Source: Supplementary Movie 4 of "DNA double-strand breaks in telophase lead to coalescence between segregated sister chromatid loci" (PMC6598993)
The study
The authors arrest Saccharomyces cerevisiae in telophase with the temperature-sensitive cdc15-2 allele (shift to 37 °C), make DNA double-strand breaks, mostly with the drug phleomycin (10 µg/mL, 1 h), and test how the cells and their already segregated chromosomes respond.

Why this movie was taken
It is the mock-treated control (vehicle, no phleomycin) for companion movies of phleomycin-treated cells. The histone H2A-mCherry (red) labels all nuclear DNA. The white outlines mark the mother and bud of an arrested cell; they are probably derived from bright field, but the paper does not say. Single panel, one focal plane, 63x objective, wide-field. Stated timing is 2 s per frame for 2 min; the file holds more frames than that implies, so some are probably repeated or interpolated. No clock or scale bar is visible in the frames seen.

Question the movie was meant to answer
In a telophase-arrested cell without phleomycin, how is the histone-labelled DNA arranged in the mother and bud, and does its shape or position change over two minutes?

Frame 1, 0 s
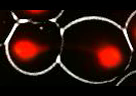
This is a budding yeast mother and bud held at the end of mitosis, with their chromosomes segregated but the cell cycle unable to finish. Cdc15 is a kinase of the mitotic exit network; it normally promotes sustained Cdc14 phosphatase release, which lets the cell lower mitotic Cdk activity, disassemble the spindle and divide. In other work, cdc15-2 cells at 37 °C stop with a long anaphase spindle holding the two chromosome sets apart inside one nuclear envelope, since yeast mitosis is closed. Neither spindle nor envelope is labelled here.

H2A-mCherry shows two compact, rounded DNA masses, one in each cell body, both well away from the bud neck, as expected after bulk segregation. The larger body is probably the mother. The smaller body's mass tapers toward the neck, and a very faint trace points neckward from the other. These may be trailing chromatin or unincorporated histone in a narrow nuclear extension; blur in this single plane cannot separate them, and no continuous signal crosses the neck. Sister chromatids that have failed to separate are an unlikely source, because in other work segregation at the cdc15-2 block appears complete even for difficult regions (PMC4723626).

Without phleomycin, this pair gives the baseline: how much segregated DNA shifts or deforms over two minutes without drug-induced breaks.

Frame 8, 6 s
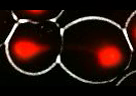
The segregated chromosomes hold their places, while the DNA in the smaller body flexes slightly toward the neck. By about 3.5 s, over two successive exposures, its round mass fills in at the base of the tail and becomes teardrop-shaped, a shape it keeps to 6 s. Its far edge does not move and the tail tip moves less than the base, so this is a local reshaping rather than travel of the nucleus. Chromatin has probably shifted within a pliable nuclear envelope, through thermal jostling or small forces from spindle or cytoplasmic microtubules; a slight tilt bringing more of the tail into focus would look similar.

The partner mass stays round and in place. Its faint trace persists and points toward the same part of the neck as the opposite tail, so it is real histone signal rather than noise. A thin nuclear extension on each side would explain it, but no signal is resolved across the neck itself. Undamaged segregated DNA can therefore appear to change outline within seconds, without the two masses approaching each other.

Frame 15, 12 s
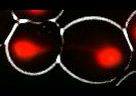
The two segregated chromosome sets stay apart, and this time the DNA in the larger body is the one that changes shape slightly. Its rounded mass becomes a little broader and flatter, with its neckward side extending a fraction while its opposite edge barely moves. Most of this appears late in the interval. The change is close to the limit of the blur, so it probably reflects chromatin settling within a deformable nucleus, or a small nuclear rotation or focus shift, rather than directed movement toward the neck.

The DNA in the smaller body keeps its teardrop shape and its tail, so the earlier reshaping was not a fleeting flicker. The faint trace from the larger body also persists along the same path, which supports a lasting thin connection, although continuity through the neck is still unresolved. So far the undamaged nuclei flex gently in place, and neither DNA mass is drawn toward the other.

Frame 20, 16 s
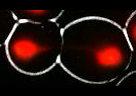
The DNA in the smaller body relaxes from a teardrop back to a nearly round mass, so its earlier bulge toward the neck was reversible. The teardrop persists through most of the interval. At the end, the bright chromatin at the base of the tail draws back, while the far edge stays put and the faint tail still reaches toward the neck. The change appears as a single step, probably between two successive exposures, so its true speed is not resolved.

A back-and-forth change like this fits chromatin fluctuating in a pliable nucleus, jostled thermally or by small microtubule forces, better than sustained pulling toward the neck. A small tilt or focus shift remains possible, although the persisting tail argues against the whole structure leaving focus.

The larger body's DNA stays in place, still slightly flattened, and its faint neckward trace remains. The undamaged chromosome sets thus change outline without approaching each other.

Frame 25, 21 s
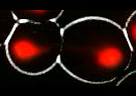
The undamaged DNA keeps fluctuating in both cell bodies, with no net travel. In the smaller body the chromatin swings back toward a teardrop: by 21 s its neckward side narrows into the base of the tail and the shoulder on one flank recedes, while the far edge stays put. This second teardrop is more lopsided than the first, so the nucleus is probably wobbling or rolling slightly about the tail rather than switching between two fixed shapes.

In the larger body the DNA rounds up again by 18 s, as its neckward edge draws back slightly, so the earlier flattening was also reversible. The two changes come about two seconds apart, giving no sign of a shared pull along the spindle axis.

The faint trace from the larger body grows dimmer by 21 s. A thin bridge drifting out of the focal plane would explain this as well as chromatin withdrawing from it, so its loss cannot be inferred.

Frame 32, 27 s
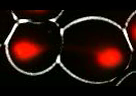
The DNA in the smaller body keeps its teardrop shape but redistributes along it. Between 22 and 24 s the bright chromatin fills out on its neckward side into a blunter, more symmetric cone, while the faint tail beyond it shortens and dims. The far edge stays put, so the nucleus has not travelled. Some tail chromatin may have slackened back into the main mass. However, a slight roll that tips the thin tail out of focus would look much the same, and the tail's dimming alone does not show that a connection was lost.

The larger body's DNA flattens and broadens slightly again from about 24 to 27 s, repeating the shape it had earlier, which fits recurrent fluctuation better than progressive deformation. Its dim trace toward the neck is still detectable, so the fading noted at 21 s was not a disappearance. The two undamaged chromosome sets remain well separated, with no sustained approach.

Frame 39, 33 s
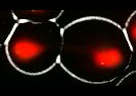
The DNA in the larger body now spreads further toward the neck than in its earlier flattenings, turning from a rounded mass into a broader, blunt-ended one. From about 29 s its neckward side extends in small steps, most clearly by 33 s, while its far edge stays almost in place. The chromatin is therefore probably redistributing within a deformable nucleus, or the nucleus is rolling to present a broader profile, rather than the whole nucleus moving toward the neck. Small microtubule forces could contribute, but neither spindle nor microtubules are labelled.

The pale dot that appears over this DNA by 31 s matches the outline layer rather than H2A-mCherry, so it should not be read as condensed chromatin or a damage focus.

The smaller body's DNA keeps its teardrop shape and short tail, so the partner shows no matching stretch. The faint trace from the larger body is barely detectable, leaving continuity through the neck unresolved.

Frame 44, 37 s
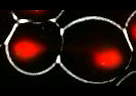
The undamaged chromosome sets stay almost unchanged over these four seconds. The DNA in the larger body keeps its broad, blunt-ended shape. Its neckward side stops advancing, and its lower margin rounds out very slightly from about 35 s, a change close to the blur limit. The extension seen up to 33 s has therefore paused without relaxing, so this chromatin can hold a stretched outline for several seconds. That fits slow redistribution or a small roll of the nucleus better than continued pulling toward the neck, which should have carried it further.

The smaller body's DNA keeps its teardrop shape, but its neckward end fills out slightly and its short tail becomes a little clearer by 37 s, while its far edge does not move. The very faint trace in the larger body still points toward the neck, but continuity through the neck remains unresolved. The pale dot over the larger body's DNA shifts a little and weakens by 37 s while the chromatin beneath it stays put, which supports reading it as part of the outline layer.

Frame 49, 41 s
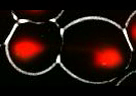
The DNA in the smaller body changes shape again, filling out at the base of its tail. The teardrop persists until about 41 s, then its neckward end becomes blunter and the mass turns into a short oval, while its far edge stays put. This resembles the redistribution seen at 22 to 24 s, so the chromatin probably keeps revisiting similar outlines as it shifts within a pliable nucleus. A small roll that foreshortens the tail could look the same. The change appears as one step, so its speed is not resolved.

The larger body's DNA loses some of its squared-off outline and becomes slightly rounder, mostly from 39 s and near the blur limit. Its stretched shape therefore seems to be starting to relax, which would make it another reversible fluctuation. The very faint trace still runs from this DNA toward the neck, so a thin connection remains plausible but unproven. Neither undamaged chromosome set has moved toward the other.

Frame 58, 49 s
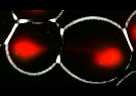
The DNA in the larger body reorients rather than rounding up. It broadens slightly toward the neck again by about 45 s. It then becomes an oblique oval by 47 to 49 s, as the shoulder where the faint trace joins slims and the shoulder farther from the neck fills out. The relaxation I suggested at 41 s therefore did not continue. A small roll of the nucleus, or chromatin shifting inside it, explains this better than a pull along the mother–bud axis, because the mass does not travel.

In the smaller body, the teardrop returns by 43 to 45 s, blunts briefly near 48 s, and by 49 s again ends in a faint tail.

The larger body's trace brightens from about 45 s and now reaches close to the neck, nearly in line with that tail. Its recovery suggests that the earlier dimming was a thin bridge drifting out of focus, not chromatin withdrawing. Whether chromatin is continuous through the neck is still unresolved.

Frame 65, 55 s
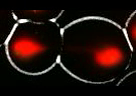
The DNA in the smaller body shifts slightly sideways, while the larger body's DNA holds still. From about 53 s the mass moves toward the flank that touches the neighbouring cell, by roughly 5% of its own width by 55 s: the opposite flank draws in and the near flank moves out, while its far edge and its reach toward the neck barely change. It keeps its teardrop outline and short tail. Because both flanks move the same way, the mass has probably swung about its tail, or rolled a little, rather than only slimmed. The movement runs across the mother–bud axis, so it is not a pull toward the neck.

The larger body's DNA keeps its oblique oval shape, so the reorientation seen by 49 s has lasted rather than flickered back.

The larger body's faint trace dims slightly, mostly near the neck by 55 s, but stays detectable. With neither DNA mass recoiling along the axis, a thin extension slipping partly out of focus is likelier than breakage or withdrawal, though continuity through the neck is still unproven.

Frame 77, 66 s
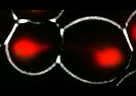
The DNA in the smaller body separates more clearly into a compact mass and a thin tail. Its teardrop persists to about 62 s. By 64 to 66 s the broad base of the tail draws back into a rounder mass, while the faint tail reaches further toward the neck and the far edge stays put. A similar rounding occurred at 16 s, but the tail is now longer. Chromatin may be leaving the cone for the main mass while a thin strand stays extended; a small roll bringing more of the tail into focus would look alike.

The larger body's DNA keeps its oblique oval to about 64 s, then levels out by 66 s as its neckward shoulder fills and the opposite one lowers, so that reorientation was also reversible. Its faint trace still lies nearly in line with the opposite tail, which supports a thin bridge, though continuity through the neck is unresolved. Both DNA masses reshape at about the same time, yet neither moves toward the other.

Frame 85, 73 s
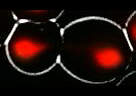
The DNA in the smaller body returns from a round mass with a thin tail to a teardrop, so the separation seen at 66 s was brief and reversible. From about 69 s the base of the tail fills in again, and by 73 s the mass tapers as a broad cone, while the thin tail beyond it shortens and dims slightly. The far edge moves in by only a small amount. As the cone filled while the tail shortened, some chromatin may have slackened back from the strand, but a small roll that foreshortens the tail would give the same view.

The larger body's DNA broadens a little toward the neck at 68 to 70 s, then draws back to its starting extent by 73 s, with its far edge almost in place. This is another brief, reversible fluctuation near the blur limit. Its faint trace still points toward the opposite tail, with continuity through the neck unresolved. The undamaged chromosome sets thus keep revisiting earlier shapes, and neither moves toward the other.

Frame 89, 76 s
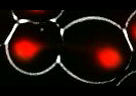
The chromosome sets in both cell bodies become slightly more compact on their neckward sides, without either nucleus travelling. In the smaller body, the DNA's cone blunts by about 74 s, and by 76 s the mass is a short, nearly round oval with only a faint tail left, its far edge still in place. The rounding at 66 s exposed a longer tail, whereas this time the tail shortens and dims. Chromatin may have settled back into the main mass, but a small roll hiding the tail would look alike.

The larger body's DNA also draws in its neckward edge by about 74 s and becomes rounder. A release of shared tension along the nuclear bridge would be expected to let the masses shift, and their far edges hold still, so independent fluctuations or a slight common focus change are likelier. Its very faint trace still points toward the opposite tail, with continuity through the neck unresolved.

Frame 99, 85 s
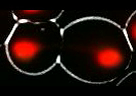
The DNA in the smaller body settles slightly away from the neck, while the larger body's DNA flattens in place. From about 79 s the smaller body's mass draws its neckward edge back a little further, and its far edge moves outward by a similar amount, roughly 4% of its length. The tail fades and shortens, most by 85 s. Because both edges shift the same way, the mass has moved or rolled slightly rather than lengthened. The far edge had edged inward by 73 s, so this mostly returns it to where it was; one such small shift is not enough to show pulling by astral microtubules.

The larger body's DNA broadens toward the neck by 79 to 80 s, draws back by 83 s, and by 85 s is a flatter, more level oval, so this is again reversible fluctuation. Its faint trace brightens briefly at 80 s, then fades, most strongly near the neck. This fits a thin extension passing through the focal plane and weakens any idea that it withdrew at 76 s. By 85 s both neckward extensions are weak, and continuity through the neck remains unproven.

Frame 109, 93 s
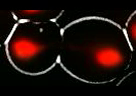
The DNA in the smaller body returns to a teardrop, so the blunt oval seen at 85 s was brief. From 86 to 91 s it stays a short, weakly tapered mass with hardly any tail. At 93 s the taper sharpens, the flank nearer the neighbouring cell slopes down into the tail, and the tail itself becomes clearer. The far edge holds its outer position to 91 s and then moves slightly back in, which weakens any reading of it as the start of a pull away from the neck. The lopsided outline resembles the one at 21 s, fitting a nucleus that rolls slightly about its tail, or chromatin shifting inside it.

The larger body's DNA keeps its flattened oval and extends a little toward the neck by 91 to 93 s, with its far edge in place. Its faint trace stays dim to 91 s, then brightens sharply at 93 s, within one exposure step and together with the opposite tail. Two neckward extensions brightening at once would be expected if one thin structure, or both nuclei, moved into the focal plane. Continuity through the neck remains unresolved, and the chromosome sets stay apart.

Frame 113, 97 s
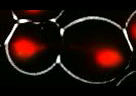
The chromosome sets reshape only slightly over these four seconds, and both stay in place. In the smaller body, the bright DNA draws back a little from the base of its tail by 95 to 97 s, turning the sharp taper of 93 s into a rounder mass, while the thin tail stands out more clearly and still points toward the neck. This repeats, more weakly, the mass-and-tail arrangement seen at 66 s. Chromatin has probably shifted from the cone into the main mass within a pliable nucleus while a thin strand stayed extended, although a small roll exposing more of the tail would look the same.

The larger body's DNA keeps its broad, flattened outline, and its neckward side extends slightly by 97 s, close to the blur limit. Its faint trace remains nearly in line with the opposite tail, which still favours a thin nuclear bridge, but continuity through the neck is unresolved. The return to an earlier shape fits recurrent fluctuation rather than progressive movement of either chromosome set.

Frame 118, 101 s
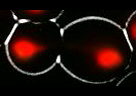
The chromosome sets in both cell bodies round up slightly, and neither travels. In the smaller body, the DNA loses its squarer shoulder on the side away from the neck by about 99 s and becomes more evenly round, while the thin tail still points toward the neck. The mass-and-tail arrangement therefore persists through 101 s, which suggests a strand can stay extended while the bulk chromatin shifts or the nucleus rolls a little.

In the larger body, the DNA's neckward edge draws back by 100 to 101 s, so the broad outline of 97 s relaxes into a rounder one, as it has before. Its faint trace dims from about 99 s while the opposite tail does not shorten. A bridge that had snapped would probably let the tail retract too, so this part slipping out of focus is likelier, though continuity through the neck remains unproven. All these changes are close to the blur limit and fit reversible fluctuation.

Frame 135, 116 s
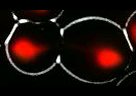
The DNA in the smaller body turns oblique while staying in place. It keeps its round mass and thin tail until about 107 s, slants by 110 s, evens out briefly at 111 to 113 s, and by 116 s is a tilted oval. The flank facing the neighbouring cell slopes away, the opposite neckward shoulder fills out, and the far edge holds. The tail still points toward the neck and becomes slightly longer and clearer from 110 s, so the bulk chromatin has shifted, or the nucleus has rolled, without the strand being reeled in. The return at 111 to 113 s argues against a steady pull.

The larger body's DNA changes less: its neckward side squares off slightly by 116 s, near the blur limit. Its faint trace strengthens only a little around 107 to 114 s and falls back by 116 s, and its end nearest the neck is now especially weak. Continuity through the neck therefore remains unproven.

Over nearly two minutes, this undamaged pair has reshaped repeatedly on the scale of seconds, yet the two chromosome sets have not approached each other.

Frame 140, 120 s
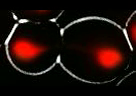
The DNA in the smaller body shifts slightly toward the neck and takes a lopsided teardrop outline. From about 117 s its bright chromatin fills into the base of the tail, most fully by 120 s, while the far edge follows inward by a similar small amount. Its overall length is therefore almost unchanged, so a small shift or roll explains this better than stretching. The slant from 116 s persists, and the mass also moves a little away from the flank that touches the neighbouring cell.

The larger body's DNA rounds up by 120 s as its neckward edge draws back, close to the blur limit. The two masses thus shift the same way along the mother–bud axis, one toward the neck and one away, so the gap between them does not close. They are not being drawn together. The faint trace still points toward the opposite tail, but continuity through the neck remains unproven.

By two minutes, the undamaged chromosome sets have kept changing outline but remain well separated, giving a baseline of local fluctuation without sustained approach.

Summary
Arrested without Cdc15 activity, this yeast mother and bud hold their segregated chromosomes apart. In other work, a long anaphase spindle and one nuclear envelope span such cells; neither is labelled here.

H2A-mCherry shows one compact DNA mass in each cell body, far from the neck, from 0 to 120 s. The distance between their centres stays within about 2% of its mean. In the smaller body, the DNA repeatedly switches between teardrop (6, 27, 55, 93, 120 s) and rounder or oval shapes (16, 66, 85 s), mostly on its neckward side. In the larger body, it broadens toward the neck by 33 s, becomes oblique by 49 to 55 s and later rounds up. Far edges move little; small shifts of a whole mass, sideways at 55 s and along the axis at 85 and 120 s, amount to about 5% of its size or less.

Faint traces point neckward from both masses and wax and wane. Chromatin is probably shifting inside pliable nuclei that also roll slightly. Neither mass approaches the other.

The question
The DNA forms two separate, compact masses, one in the mother and one in the bud, each with a faint neckward extension. Their shapes change subtly and reversibly within seconds, but their positions do not change appreciably over two minutes. Frames at 0, 27, 55, 85 and 120 s show the stable separation; 16, 33, 49, 66 and 93 s show the reshaping. No dense histone bridge joins them: in two companion movies of phleomycin-treated cells, a bridge several times brighter relative to the masses crosses the neck throughout.

The movie answers clearly for arrangement and lack of approach in this pair, but only partly for shape, because one blurred focal plane cannot separate deformation from rolling or focus drift. The histone signal also fades over the movie, so the slow apparent shrinkage of both masses should not be read as compaction. A very faint connection through the neck cannot be excluded. One cell also cannot establish typical behaviour or, alone, an effect of phleomycin.

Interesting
First, the neckward traces lie nearly in line, and the larger body's trace recovers after dimming (45 to 49, 80 and 93 to 97 s). They could be a thin, histone-poor nuclear bridge, or two separate extensions, holding free histone or a little trailing chromatin. Unresolved rDNA is less likely, since segregation at the cdc15-2 block appears complete even for difficult regions (PMC4723626). I am confident the traces are real, but have low to moderate confidence in a bridge. Confocal stacks with a nuclear-envelope marker and an rDNA array tag would test this.

Second, the smaller body's DNA revisits similar shapes, and its changes often lack a match in the partner: the centres of the two masses move independently along the mother–bud axis, and their neckward edges are only weakly coordinated (correlation about 0.3). The two nuclear lobes may be jostled mostly locally rather than by shared spindle tension. Confidence is low to moderate, since rolling looks similar. Fast 3D imaging with labelled spindle poles, with and without nocodazole, would help.

Third, the extensions are unequal: the smaller body's tail is usually shorter and brighter, the larger body's trace longer and fainter. Trailing chromatin may be distributed unequally, or the extensions may be tilted through the focal plane. Confidence is low. Summed 3D histone intensity in many pairs, with mother and bud identified, would distinguish these.

